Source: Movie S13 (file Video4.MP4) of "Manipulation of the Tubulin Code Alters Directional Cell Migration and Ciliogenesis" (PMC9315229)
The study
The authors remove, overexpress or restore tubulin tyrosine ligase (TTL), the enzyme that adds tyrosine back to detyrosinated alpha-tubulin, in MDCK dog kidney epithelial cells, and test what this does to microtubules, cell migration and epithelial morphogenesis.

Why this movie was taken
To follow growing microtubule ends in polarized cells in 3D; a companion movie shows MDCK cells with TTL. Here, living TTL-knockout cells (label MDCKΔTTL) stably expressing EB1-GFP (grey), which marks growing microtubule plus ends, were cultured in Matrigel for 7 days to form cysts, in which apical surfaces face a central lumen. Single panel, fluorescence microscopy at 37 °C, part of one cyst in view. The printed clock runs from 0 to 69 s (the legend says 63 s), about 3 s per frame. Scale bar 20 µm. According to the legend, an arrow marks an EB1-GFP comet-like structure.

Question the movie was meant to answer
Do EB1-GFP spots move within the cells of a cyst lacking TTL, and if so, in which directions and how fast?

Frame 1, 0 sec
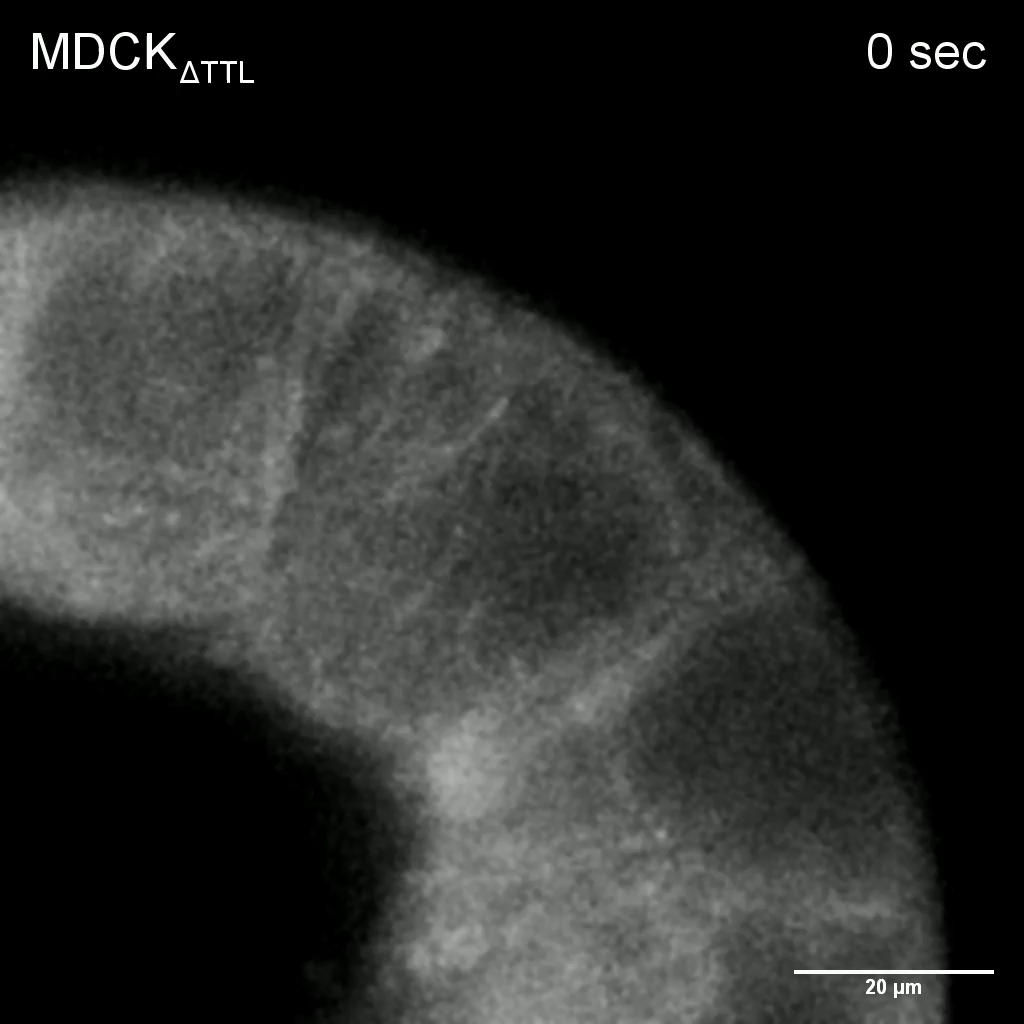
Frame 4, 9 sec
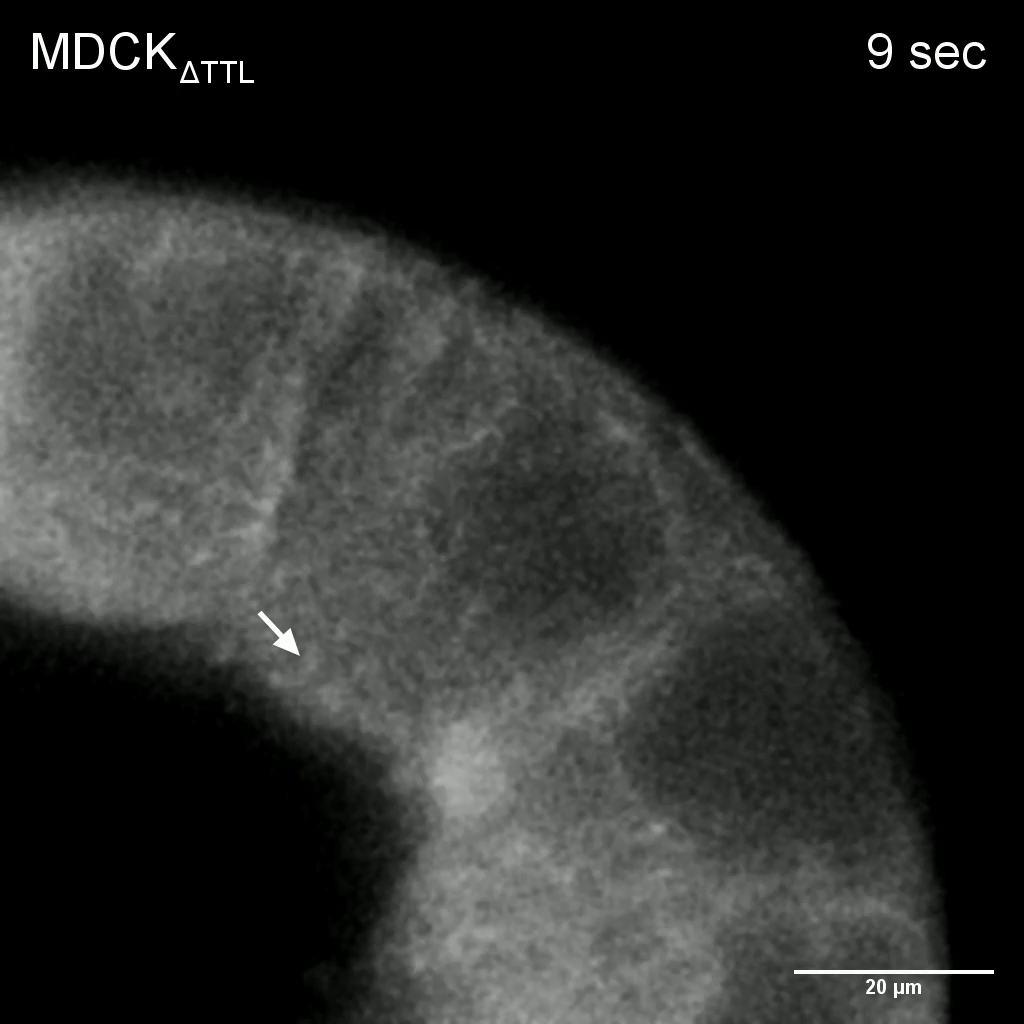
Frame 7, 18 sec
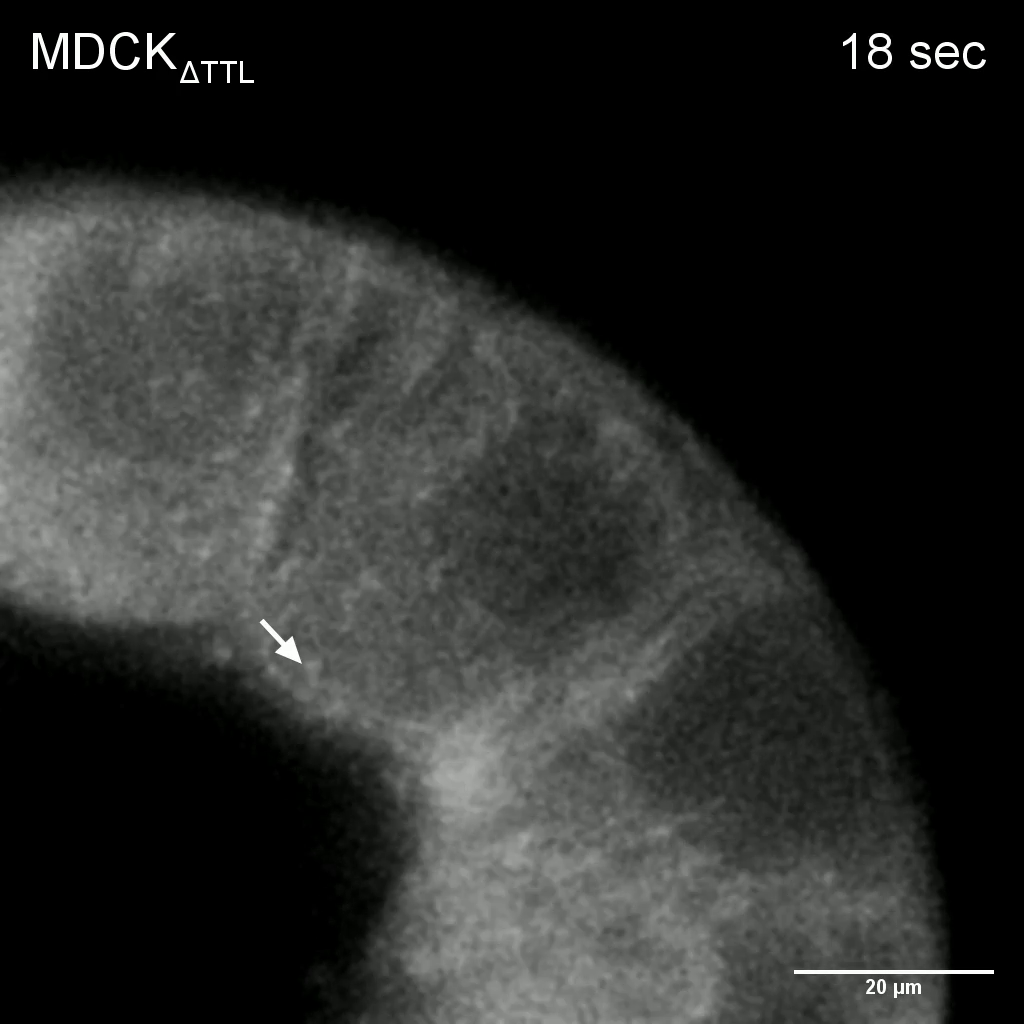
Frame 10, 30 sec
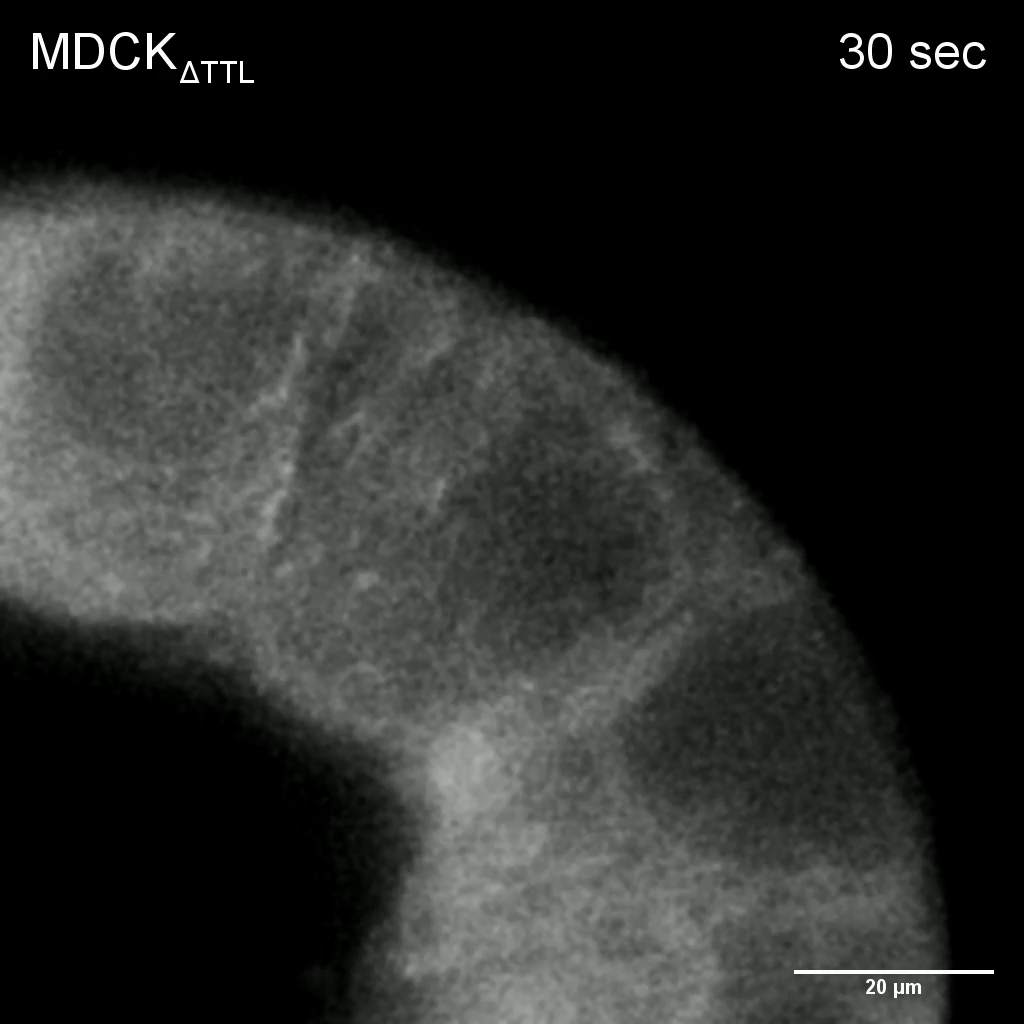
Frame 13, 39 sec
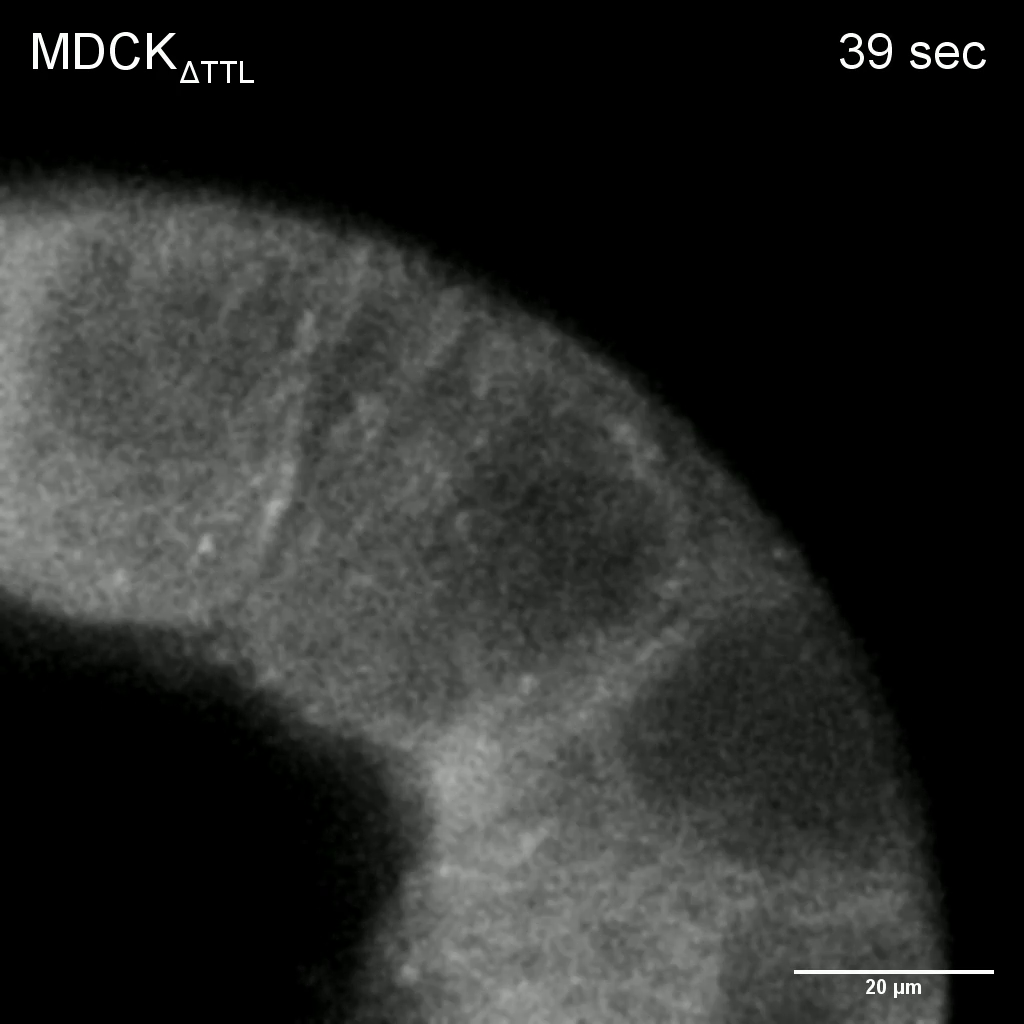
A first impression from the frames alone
Against the printed scale bar, the cells and nuclei look about twice the size expected for MDCK. Seen: by the printed 20 µm bar, the wall is roughly 40 µm from lumen to Matrigel, and the dim probable nuclei are roughly 18-25 µm across. Established: MDCK cyst cells are usually far shorter and their nuclei are nearer 10 µm. Inference: either these are unusually tall, large-nucleus cells (enlarged or polyploid, linked to TTL loss or to clonal selection), or the bar is miscalibrated. The second would scale every length and speed in the notes, and could bring the roughly 0.2 µm/s comet down to about 0.1 µm/s. The notes do not question the scale.

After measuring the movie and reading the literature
Movie scale bar probably makes cells too large
The kidney cells in this movie look giant by its printed 20 µm bar, but so do normal cells in the control movie, and the paper's own figures give scales two to four times smaller, so the bar is probably wrong and no effect of losing the enzyme is shown.

The deciding test, the raw pixel size, is not available, and comet speed speaks against my reading. What follows is therefore a probable, not proven, scale error.

By its printed bar this cyst lacking TTL has giant cells. The bar spans exactly 200 pixels; against it the wall is 44-48 µm tall and 3 of 3 visible nuclei are 21-26 µm wide. The first reader's observation holds.

TTL loss does not explain it. The control cyst has an identical 200-pixel bar, a wall of 47-52 µm, and 3 of 3 nuclei 19-22 µm wide. The knockout nuclei are about 19% wider in pixels, but that is three nuclei in one cyst each, with magnification unverified. It could not produce a twofold excess.

The paper's own pictures disagree with the bar. Figure 6A shows what appears to be the same living knockout cyst, whole, about 43 µm across by its own bar, where the movie implies about 173 µm. Matched features give a fourfold conflict for the knockout and 2.6-fold for the control. Figure 4A likewise gives a smaller scale than both flat-cell movies, about 1.9- and 2.7-fold. So 4 of 4 movies conflict in the same direction, all by eye-matched landmarks. Fixed knockout cysts are 39 and 51 µm across, and Figure 8F plots about 1000 µm² mean area against 23,600 implied here. EB1 spots look twice as wide by the cyst bars as by the flat-cell bars, a weaker point because those bars are doubtful too.

Several measurements go the other way. Control comets move 0.22 µm/s by the printed bar, an ordinary speed, and only about 0.09 rescaled; flat-cell comets also become slow. Figure 6A would make the knockout nuclei a small 5-6.5 µm. Its control cyst, 82 µm, exceeds the Figure 8F mean, and Figures 4B and 6B carry yet other scales. No figure is therefore an absolute standard.

I put a bar error of at least twofold at 0.88, in these two cyst movies only. Its cause, perhaps enlargement without rescaling, is inferred. Whether published speeds used the wrong pixel size is untested: 8 of 8 arrowed comets in Figure 6B move 0.09-0.18 µm/s by their own bars, below Figure 6C.

Passages read do not mention the conflict. The nearest opened earlier paper describes flat knockout cells, not tall ones. This is a calibration warning, not new biology.

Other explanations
(1) Enlargement or polyploidy from TTL loss explaining the twofold oversize: about 0.02. Against: 3 of 3 control nuclei and the control wall are also oversize. For a small real difference: S13 nuclei are about 19% wider in pixels, 3 vs 3 in one cyst each, magnification unverified; not testable further.
(2) True giant cells in both EB1-GFP lines (culture or clonal selection), bars correct: about 0.05. For: ordinary comet speed. Against: Fig. 6A, same live lines, normal sizes.
(3) Fig. 6A bars wrong and movie bars right: about 0.05. For: normal comet speeds and inconsistent figure bars. Against: independent fixed-cyst panels and Fig. 8F.
(4) Error real but below 2-fold: covers the remainder of doubt.
(5) Spots wider in cysts through scattering, defocus or noise (S13 spots include noise peaks): plausible in part; weakens ruler (4) only.

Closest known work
PMC9315229 (source, opened): nearest; its Figs 6A and 8F give the same kind of cyst at about 36-82 µm diameter. What is left as new is only that the movie bars conflict with them.
PMC7892909 (opened): same laboratory's TTL-knockout MDCK cells are flat and slow to gain height, opposite to unusually tall cells; no nuclear enlargement in passages returned.
PMC12238380 (opened): MDCK and other organoids seeded in cavities 10-17 µm high, about one cell diameter; concerns single cells, so only indirect support.
PMC3520985 (abstract only): misexpression of a different family member, TTLL12, raises chromosome number; a lead, not a test.
One search returned no correction notice.

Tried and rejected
S13 tracking: 86 straight tracks vs 110 in shuffled frames, no speed claimed; controls worked (S12 71 vs 9, S10 72 vs 11, S11 92 vs 7). Interpolation period test: peaks at multiples of 1/4 or 1/8 in all four movies, may be compression. Fig. 6A box as scale: drawn smaller than its inset, so homologous features used. First spot-width run ran out of memory, redone. Threshold segmentation leaked in 2 of 3 S13 and 1 of 3 S12 nuclei; replaced by rays, which withdrew my earlier statement that cells match within 15%. Treating S10/S11 bars as a trusted ruler: rejected after Fig. 4.

